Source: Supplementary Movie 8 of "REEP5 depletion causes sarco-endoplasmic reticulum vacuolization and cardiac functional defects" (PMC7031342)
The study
The authors ask what REEP5, a membrane protein of the sarco-endoplasmic reticulum, does in heart muscle. They reduce or remove it in cultured mouse heart muscle cells, in mice and in zebrafish embryos, and examine cell structure, heart shape and heart function.

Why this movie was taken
It belongs to a zebrafish set in which different amounts of a CRISPR guide RNA against reep5 (1X, 2X or 3X) were injected with Cas9 at the one-cell stage and the injected embryos themselves were filmed. This one looks at the trunk rather than the heart. Two embryos at 96 h post fertilization lie side by side: left, control; right, injected with 2X REEP5 guide RNA. It is a bright-field movie with no fluorescent marker, so colours and dark patches are not reporters. The paper says its zebrafish bright-field movies were taken on a Zeiss AXIO Zoom V16 at ×63. No clock or scale bar is seen in the first and last frames, and the frame interval is not given.

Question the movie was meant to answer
What does blood circulation in the trunk look like in each embryo, and does it differ between them?

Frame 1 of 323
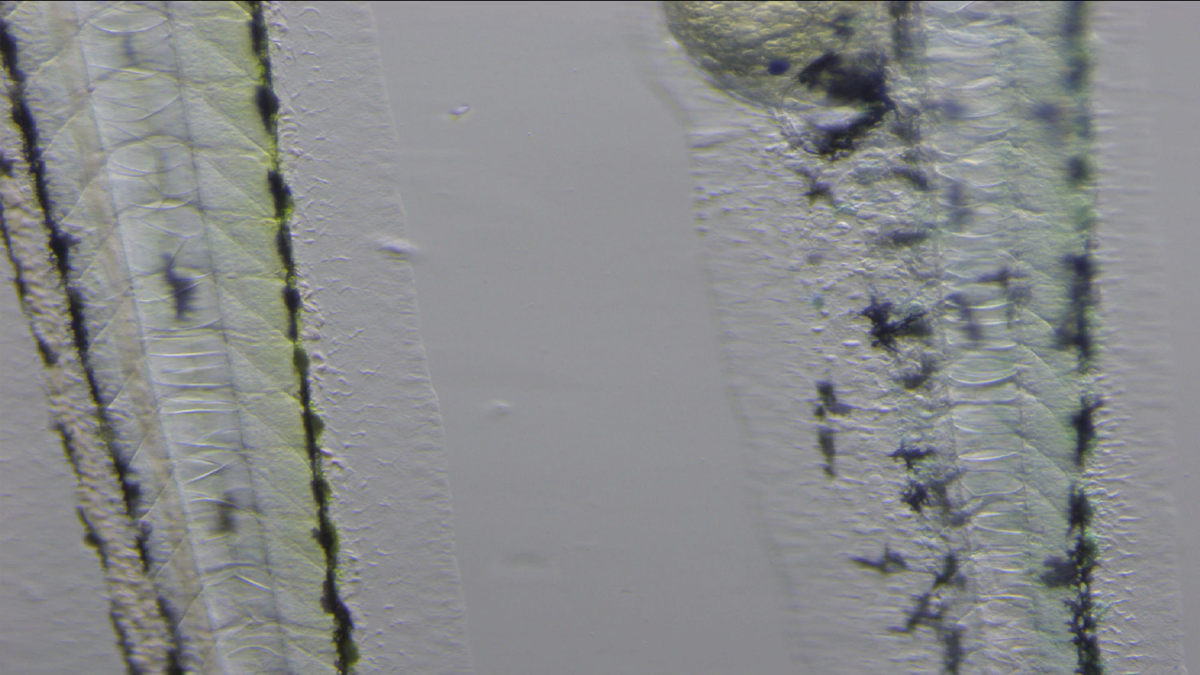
The trunk circulation is the far end of the heart's pump. The ventricle drives nucleated red cells down the dorsal aorta beneath the notochord, through intersegmental vessels between the muscle blocks, and back by the axial vein. REEP5 belongs to the sarco-endoplasmic reticulum, whose calcium release and reuptake help power each heartbeat alongside calcium entering across the cell membrane (in adult zebrafish heart muscle, PMC4418605), so losing it could weaken the pump and slow or stop this flow. Larvae this small take up enough oxygen by diffusion through the skin to survive poor flow for days (PMC3925185), so a failure can be seen in a living animal. Injected embryos are usually mosaic, with editing differing from cell to cell.

In the control, vacuolated cells fill the notochord, chevron muscle blocks flank it and melanophores form tidy stripes. A beige band just ventral to the notochord is probably an axial vessel filled with red cells. The injected embryo has also built a notochord and dorsal muscle blocks, but its melanophores are scattered through a broad, rough ventral region, a rounded yolk mass remains, and no comparable blood-tinted band is evident. That suggests few circulating red cells or disturbed ventral tissue, although different body levels or focus could contribute. One still frame cannot show flow; moving cells will decide.

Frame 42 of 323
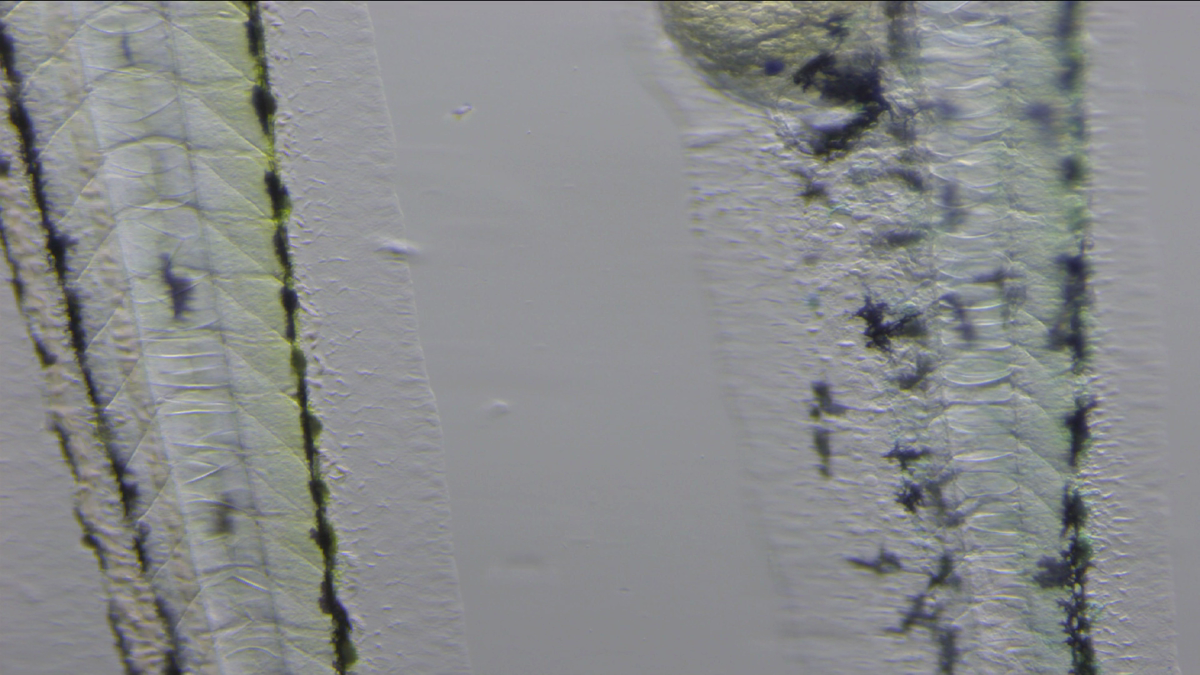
The control's heart sends red cells down the aorta in regular pulses. The column beneath its notochord turns from smooth to grainy and back about once every three frames while the muscle beside it does not, so the cells smear at each surge and resolve as it slackens. In the slower moments their pattern advances toward the tail, as arterial blood should. Cells also stream through about ten intersegmental vessels: some arise at the aorta and others pass it toward the broad ventral vein, probably arterial and venous partners (trunk intersegmental vessels form a balanced, often alternating mix, PMC6737902). The vein's grain changes with the same rhythm but less strongly, as expected of a damped pulse.

The injected embryo's trunk is nearly empty of red cells, yet it is perfused. A single blood cell, probably a red cell, runs tailward just beneath the notochord and crosses the visible trunk in about 20 frames, surging roughly every five frames. A second cell creeps headward along a curved ventral path toward the yolk, some six times slower. Aorta and vein are therefore open, and a slower beat than the control's is probably driving plasma through them. What this trunk lacks is mostly red cells. The body drifts slowly toward its ventral side without muscle shortening.

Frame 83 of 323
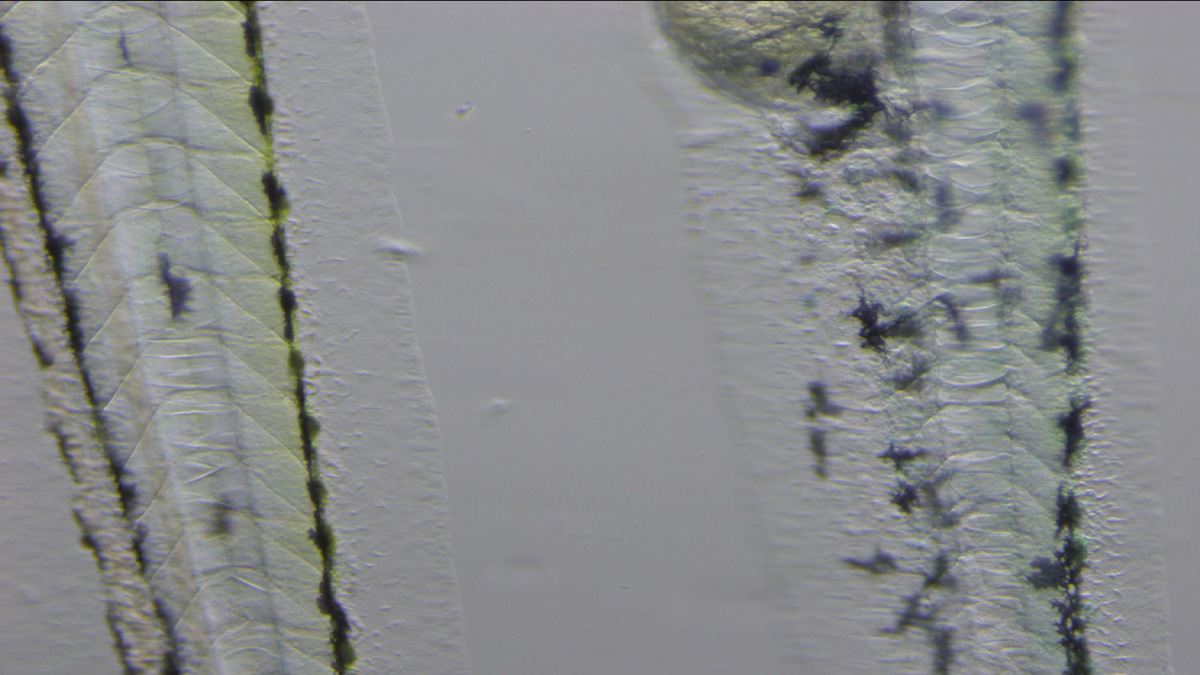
The control's heart keeps driving red cells through the dorsal aorta in pulses. The column beneath the notochord passes through more than a dozen smooth-and-grainy cycles in this interval, still about one every three frames, so cells smear together as ejection speeds them up and become resolvable as flow slackens. The neighbouring muscle shows no such cycle, which argues against a focus change. The more ventral, probably venous, band stays grainy with a weaker version of the rhythm, consistent with slower, damped return flow.

In the injected embryo, the lone cell in the ventral vessel finishes its headward journey and passes beside the yolk within the first few frames. After that no further cell can be seen travelling through the trunk. Its axial vessels are therefore open but almost empty of red cells, and without a cell to mark it, the plasma flow is invisible. Red cells may be held nearer the heart, or few may have formed or survived; a weak heart alone does not easily explain such an empty stream. Its dorsal side drifts ventrally farther than its ventral side or yolk end while the control hardly moves, so this body is beginning to roll.

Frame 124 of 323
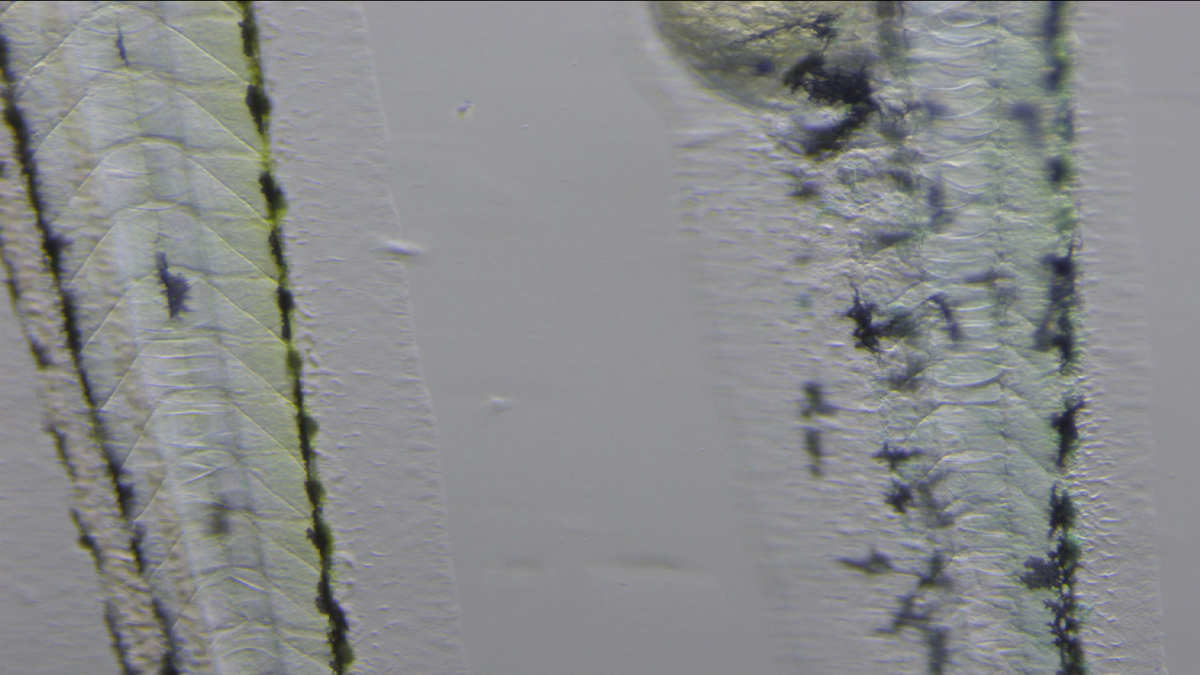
The control's heart is still sending blood down the trunk in pulses. The aortic column keeps switching between smooth and grainy about once every three frames, the same rhythm as in the earlier intervals, so the beat is steady. Where cells are resolved, their pattern again shifts toward the tail. The probable vein stays grainy, as expected where capillary resistance has damped the pulse.

The injected embryo's trunk carries no visible blood cell during this interval. Neither the path beneath the notochord, where one cell ran tailward earlier, nor the curved ventral path, where another returned, shows anything moving. Since those cells showed both vessels to be open, the likelier reading is that plasma still passes while red cells are too rare to mark it, although a pause in the beat would look the same. Melanophores, notochord and muscle borders move slowly ventrally, the dorsal ones most, without visible muscle shortening, so slow rolling is likelier than a twitch.

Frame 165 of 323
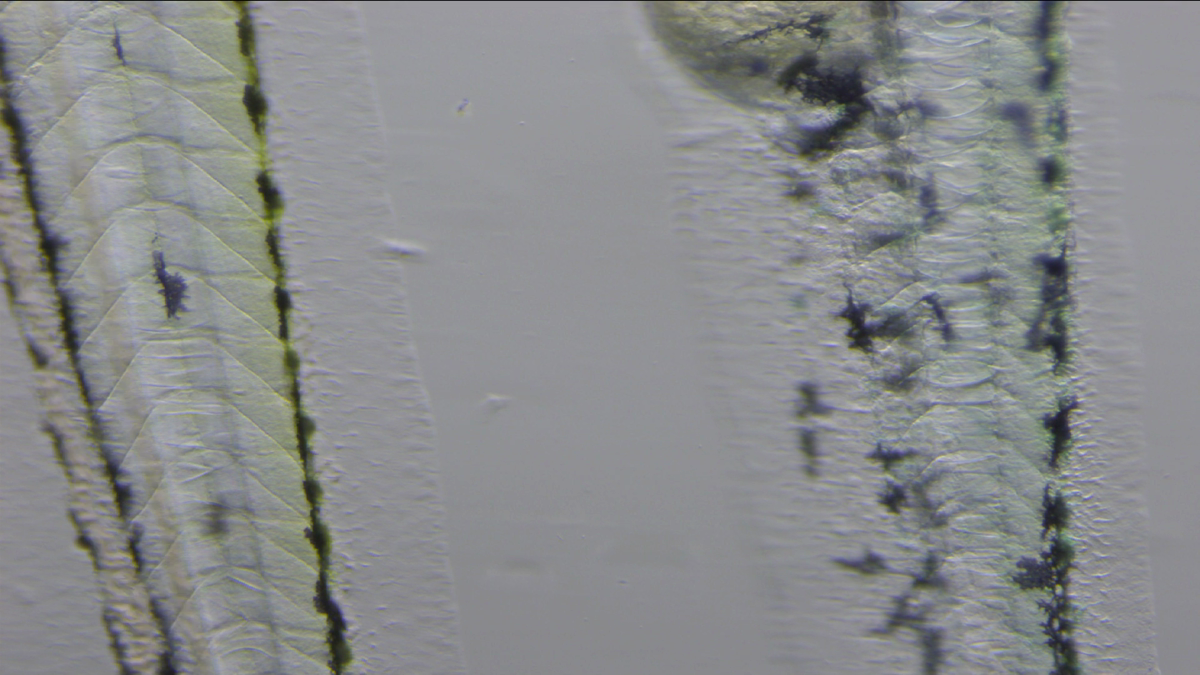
The control's heart is still driving pulsatile flow through the trunk. The column of red cells beneath its notochord goes on alternating between a grainy and a smooth beige band about every three frames, so the cells speed up and smear with each beat. The more ventral, probably venous, band keeps its grain.

The injected embryo's trunk again shows no blood cell passing beneath the notochord or along the ventral vessel. Cells that passed early in the recording would be easy to follow here, so the gap between arrivals is real and many beats long. Its body moves ventrally about four times as far as the control's in this interval, and its dorsal side farther than its ventral side, so it is rolling slowly by itself rather than drifting with the dish. Full flow in the neighbouring control argues against a dish-wide cause such as cold or anaesthetic, if both were treated alike. The injected trunk also stays translucent, which argues against widespread tissue death explaining the scarcity of red cells.

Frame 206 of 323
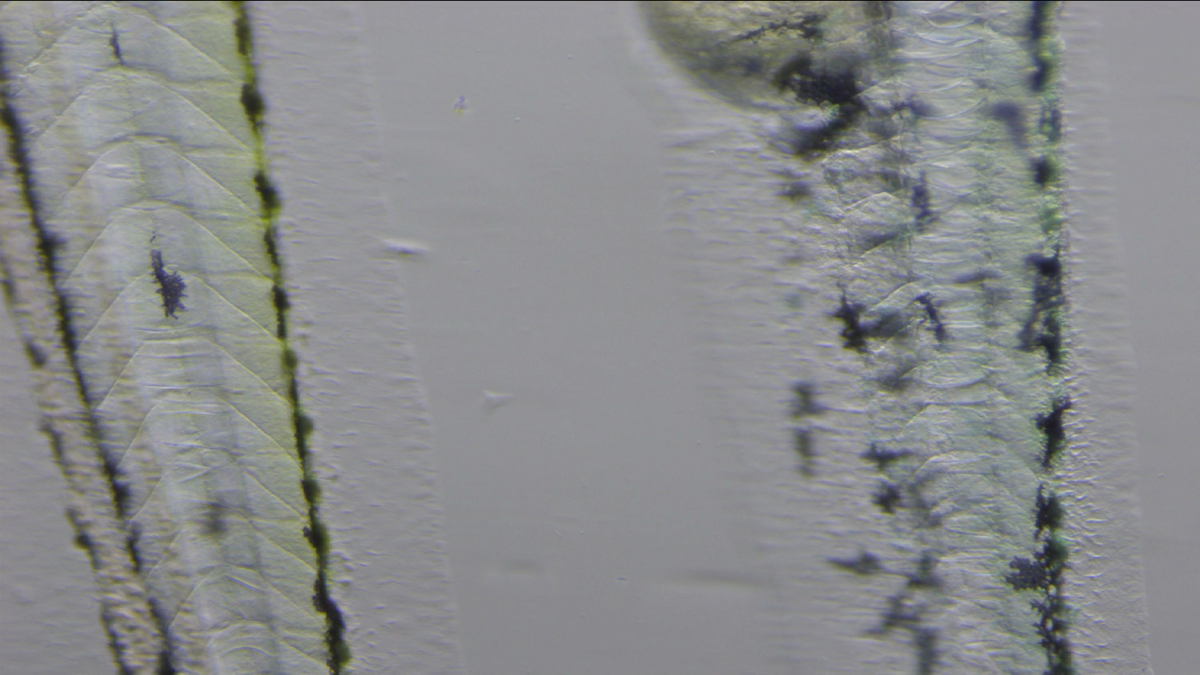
The control's heart keeps its trunk supplied. The column beneath the notochord continues its smooth-to-grainy cycle about once every three frames, and the more ventral, probably venous, band stays packed with grain, so arterial pulsing and venous return both continue.

The injected embryo's heart shows itself again near the end of this interval. After a long gap, a blood cell enters beneath the notochord at about frame 199 and heads tailward, and a second follows a few frames behind. Both keep the same line and nearly the same average speed as the lone cell at the start, and the first again advances in unequal steps, as a pulsing flow would carry it. Plasma has therefore probably been moving through this aorta in between, with no cells in it to show the flow. The limiting thing is the supply of red cells to the trunk, not a closed aorta or a fully stopped pump.

Its melanophores, muscle borders and notochord keep their arrangement as the body continues to roll slowly, its dorsal side moving most. No muscle block visibly shortens.

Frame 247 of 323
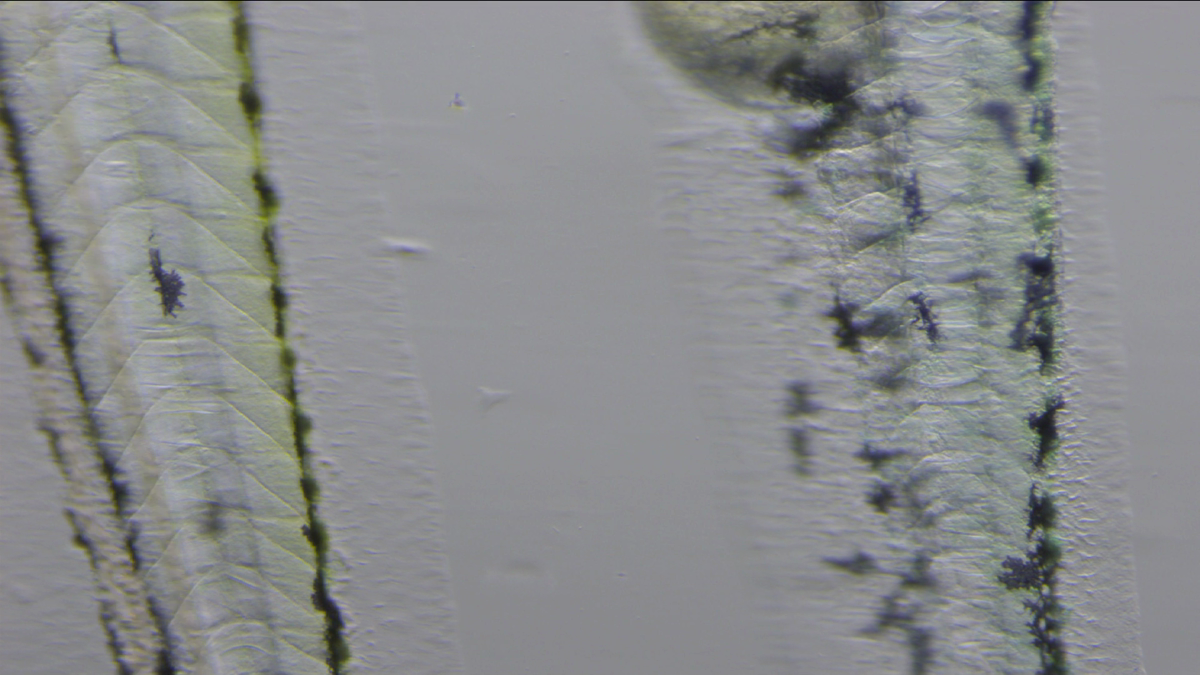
The control's heart continues to push blood through the trunk. The column of red cells beneath its notochord still alternates between smooth and grainy about every three frames, with cells advancing tailward when they can be resolved, and the probable vein keeps its grain. The contrast of the column is weaker because focus is leaving the deep vessels, but the rhythm is unchanged.

In the injected embryo, the two blood cells that had just entered run on down the aorta, one well behind the other, and leave the tailward end of the view by about frame 221. The trailing cell speeds up and slows about every five frames, as the first cell of the recording did, so its heart is probably beating at a little under two thirds of the control's rate. Afterward the vessel is empty again. The body rolls slowly toward its ventral side, dorsal tissue moving most, without a muscle block shortening.

If editing is mosaic, unedited heart muscle could supply this residual beat. One animal cannot tell REEP5 loss from injection toxicity or off-target cutting, particularly since the control's treatment is not stated.

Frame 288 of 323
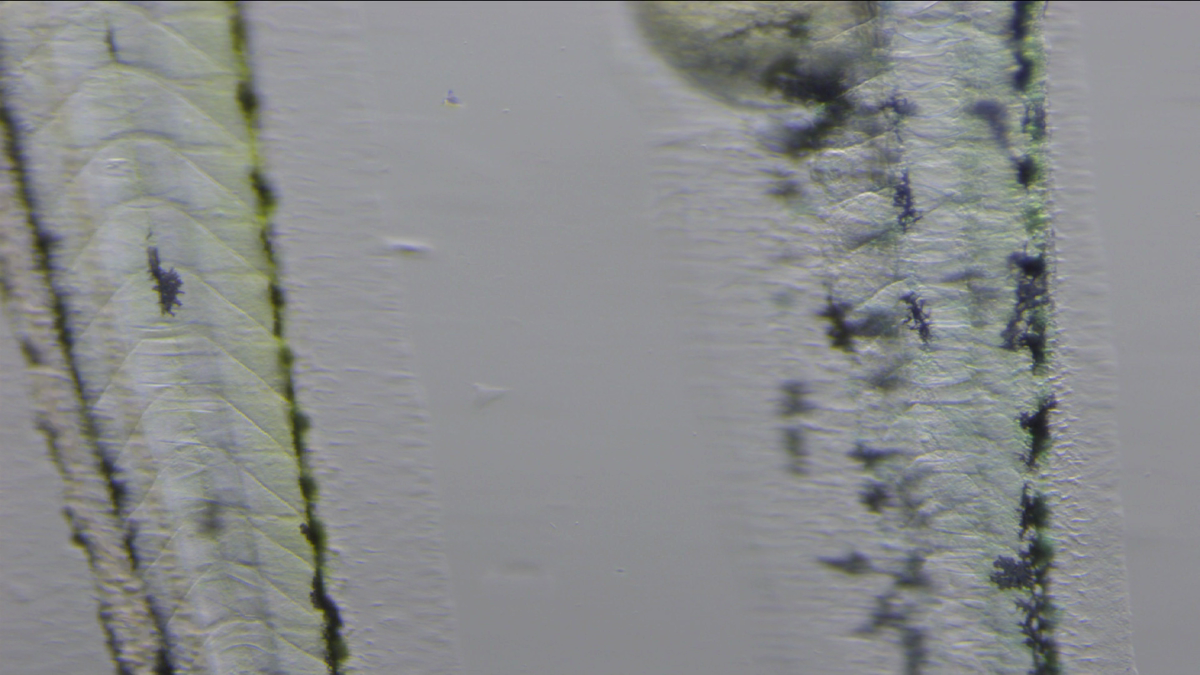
The control's axial vessels stay filled with moving red cells. The column beneath its notochord is still switching between smooth and grainy about once every three frames, and this interval ends on a grainy moment, with single cells resolvable between two smoother frames. The pulse is therefore as regular as before, although it is fainter because the deep vessels are going out of focus. The more ventral, probably venous, band remains grainy.

In the injected embryo, another single cell returns. From about frame 276 it travels headward along the curved ventral path toward the yolk, the same route as the first returning cell and somewhat faster. It is much slower than the cells that ran down the aorta, as expected of venous return. It could be one of the cells that passed tailward earlier, but that cannot be followed. No cell is seen beneath the notochord in this interval.

The outer, rippled part of its ventral region resembles the margin on its dorsal side and is probably fin fold, which normally carries little or no blood at this age. The melanophores, muscle borders and yolk edge keep moving ventrally, dorsal side most, as the body rolls.

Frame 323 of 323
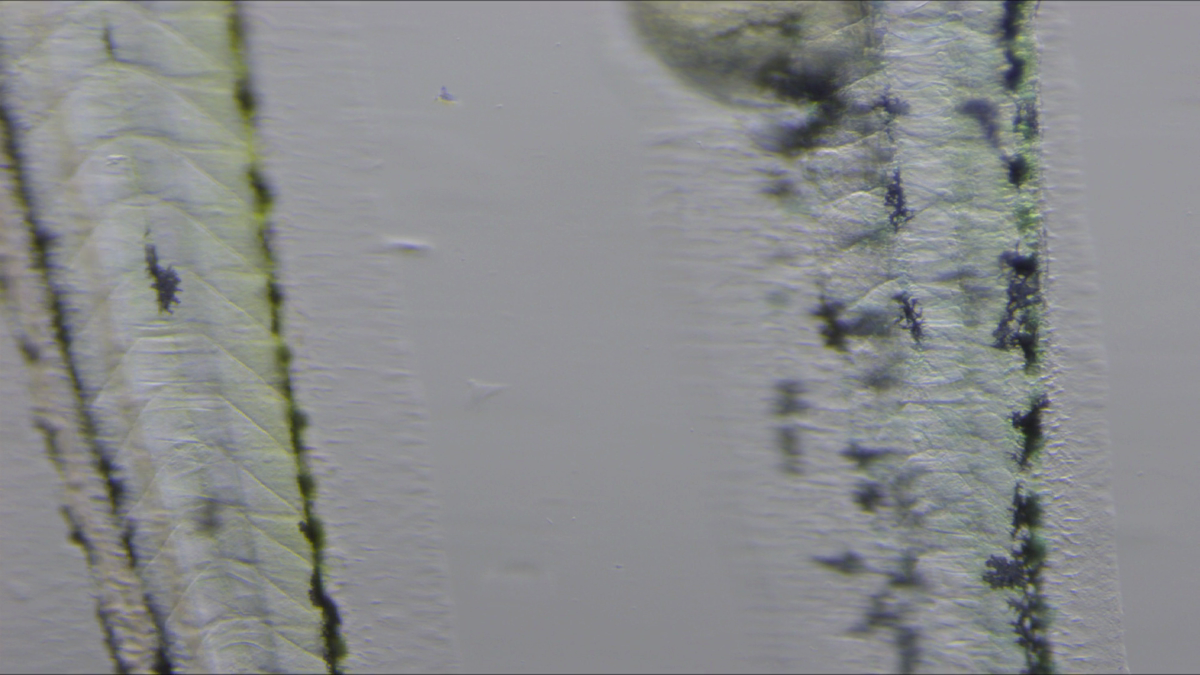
The control's trunk remains supplied to the end of the recording, and its aortic column keeps pulsing about once every three frames. The last frame happens to fall on a smooth moment. The probable vein keeps its grain.

In the injected embryo, the returning cell continues headward and fades from view near the yolk by about frame 305. No further cell is seen, and its vessels end as they were for most of the movie, open but with almost nothing in them. The body keeps rolling toward its ventral side, with dorsal melanophores moving more than ventral ones, and no muscle block visibly shortens.

Together, the control has dense, pulsing flow, while the injected trunk has only rare single cells: three seen going tailward and two coming back. Circulation there is severely depleted rather than wholly stopped. A slow, weak pump after REEP5 loss is a plausible part of the cause, but the heart is out of view, and too few circulating red cells is the more direct description. Counting red cells near the heart and yolk, and testing whether reep5 RNA restores them to the trunk, would separate pooling from anaemia or injection toxicity.

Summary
The heart drives red cells down the dorsal aorta beneath the notochord and receives them back through the axial vein. Calcium cycling in the sarco-endoplasmic reticulum, where REEP5 sits, helps power each beat. No time scale is given, so rates are in frames.

The control trunk has dense, pulsing flow throughout. Its aortic column turns smooth and grainy about once every three frames from start to end, its resolved cells shift tailward, and cells fill about ten intersegmental vessels and a broad vein whose grain carries a weaker pulse.

The injected trunk has no column of blood, but it is not without flow. Single blood cells, probably red cells, run tailward beneath the notochord (one in frames 1–20, two between about 199 and 221) and return headward along a ventral vessel, several times slower (frames 1–48 and about 276–305). The arterial cells speed up and slow about every five frames. Meanwhile its body rolls slowly, dorsal side most, with no visible muscle shortening, and focus gradually leaves the deep vessels of both larvae.

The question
Answered for this pair: circulation differs greatly. The control carries a continuous stream; the injected larva carries five visible cell passages in 323 frames. The authors describe its trunk circulation as completely arrested. The movie supports near-absence of red cells, but the cells that do pass show that aorta and vein are open and that something still pumps. They average about the speed the control's cells have in their slower moments, so the stream is emptier far more clearly than it is slower. The rhythms suggest a heart rate a little under two thirds of the control's, if neither beat is faster than the frames can follow. Plasma flow between passages cannot be seen, later frames could hide faint cells as focus shifts, body levels may differ, and there is one larva per condition.

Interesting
A nearly empty aorta with moving cells points to missing red cells as well as a weak pump. They may be pooled near the heart and yolk, or too few may have formed or survived. In the paper's 2X heart movie the heart is straight and still moving, and the authors report a markedly reduced beat without ventricular contraction; perhaps an atrium alone can push plasma this far. That the two movies show the same larva is not stated. Imaging heart, yolk and trunk together with a red-cell reporter would test this. The 1X larva in the companion trunk movie still has cells in its main and intersegmental vessels, which fits a dose effect but is again one animal.

The injected larva's melanophores are scattered and branched ventrally, whereas the control's form compact stripes. Disturbed pigment-cell migration, developmental delay or missing vessel-associated cues could explain this. Stage-matched counts and crest-cell tracking, with reep5 RNA rescue, would test it.

A rounded yolk mass remains in the injected larva. Poor circulation may slow yolk use, or the animal may be delayed or swollen. My confidence is low because the control's matching level is not shown. Serial yolk measurements against a non-beating *tnnt2a* morphant would help.

The injected larva keeps a vacuolated notochord and chevron muscle blocks despite so few red cells. Axial tissue probably formed without needing normal flow, since oxygen reaches larvae this small through the skin (PMC3925185), but muscle function is untested and anaesthesia could explain the stillness. Touch responses and muscle calcium imaging would show whether muscle is weak too.

